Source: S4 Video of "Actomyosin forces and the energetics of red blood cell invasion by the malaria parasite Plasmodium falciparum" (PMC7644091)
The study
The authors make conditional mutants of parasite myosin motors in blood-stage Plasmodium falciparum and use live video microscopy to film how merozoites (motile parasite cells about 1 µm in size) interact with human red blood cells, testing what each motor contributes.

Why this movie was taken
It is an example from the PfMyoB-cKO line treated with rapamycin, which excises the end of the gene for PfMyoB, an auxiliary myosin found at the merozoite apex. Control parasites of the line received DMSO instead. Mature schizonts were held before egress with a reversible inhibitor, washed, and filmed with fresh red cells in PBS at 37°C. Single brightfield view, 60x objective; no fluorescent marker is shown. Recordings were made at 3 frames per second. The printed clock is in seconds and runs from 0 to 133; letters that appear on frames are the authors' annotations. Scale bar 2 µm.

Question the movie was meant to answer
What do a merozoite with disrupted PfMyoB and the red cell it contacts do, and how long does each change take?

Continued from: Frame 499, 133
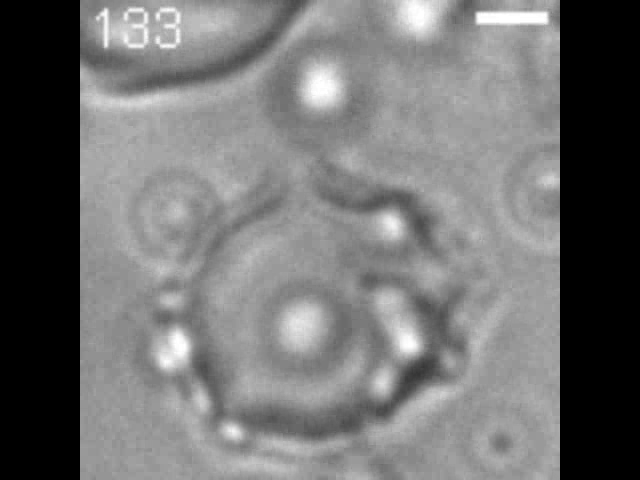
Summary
Merozoites bind red cell receptors, bend the spectrin-supported membrane and, if an apex aligns and a tight junction forms, enter using PfMyoA; the disturbed host then crenates. Here, one merozoite moved over the margin at about 3 s, when "A" appeared, and stayed near that place. Most other contacts were reversible: loose parasites drifted over the face, and dents recoiled within seconds. From about 19 s a second merozoite was held at the rim beside the first. Both pivoted and deformed the membrane more strongly at 38–43 s ("D" at 43 s), then separated. The inner one, almost certainly the first to attach, turned by roughly 110–120° in place between 53 and 60 s, then probably entered through an upper or lower face: between 65 and 81 s ("I") it shrank and faded with little sideways travel. A faint dark speck stayed there until about 120 s. The host stayed nearly smooth until about 101 s, undulated by 108 s ("E"), and buckled into lobes and points by 122 s. It was still crenated at 133 s, while the adjacent red cell's visible edge stayed smooth. The outer merozoite was never seen to enter.

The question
Partly answered. A merozoite of the treated line attached, deformed its host and probably entered, and the host then crenated without recovering by 133 s. Taking the letters as the authors' scoring, attachment to strong deformation took about 40 s (3 to 43 s), deformation to entry about 22 s (to 65 s), entry about 16 s (to 81 s), and entry's end to echinocytosis about 27 s (to 108 s). In other work with unmodified parasites and one ligand mutant, contact to entry averaged 9–13 s, entry 10–11 s and entry's end to echinocytosis 31–38 s [PMC4344246]. The long step here is therefore the 62 s before entry, where an apical myosin might act. That is one cell, and without matched DMSO controls no delay can be assigned to PfMyoB. Frames at 43, 101 and 133 s show deformation, the faint probable internal parasite and crenation; 65–81 s show the fading. Brightfield shows neither the junction nor gene excision, but another recording of the treated line shows the same fade to a dark mark during scored invasion.

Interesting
1. Two merozoites were held side by side, but only the inner one probably entered; the outer stayed attached from about 19 s at least until folds obscured it after 120 s. The inner one attached about 16 s earlier. The outer may have failed to align its apex or form a junction, or the first entry may have changed the host. The difference is fairly clear, its cause unknown. Labelling RON4 and an apical marker, and comparing multiply contacted cells in controls, would test this.

2. Crenation looked strongest beside the outer, non-entering merozoite, although lobes also formed elsewhere. Adhesion might focus buckling, or that parasite might release rhoptry material without entering: merozoites blocked with cytochalasin D can trigger echinocytosis without invasion [PMC4344246]. Confidence is low, since the entry site was nearby. Host calcium and membrane-lipid dyes, with entry blocked by cytochalasin D, could separate these.

3. The inner merozoite turned on the spot just before entry. A mostly one-way sweep suggests motor-driven pivoting about a fixed contact, perhaps while the apex is being aligned, but Brownian rotation on a tether is not excluded; I am moderately confident. The authors report similar swirling in wild type. Filming an apical marker in PfMyoA-deficient merozoites would test it.

4. Loose merozoites jumped over 1 µm between frames, exceeding the reported gliding speed of about 0.6 µm/s [PMC13212327]. Brownian motion or flow probably helps them sample the host; I am moderately confident. Faster filming with PfMyoA-deficient merozoites and tracer beads would test it.

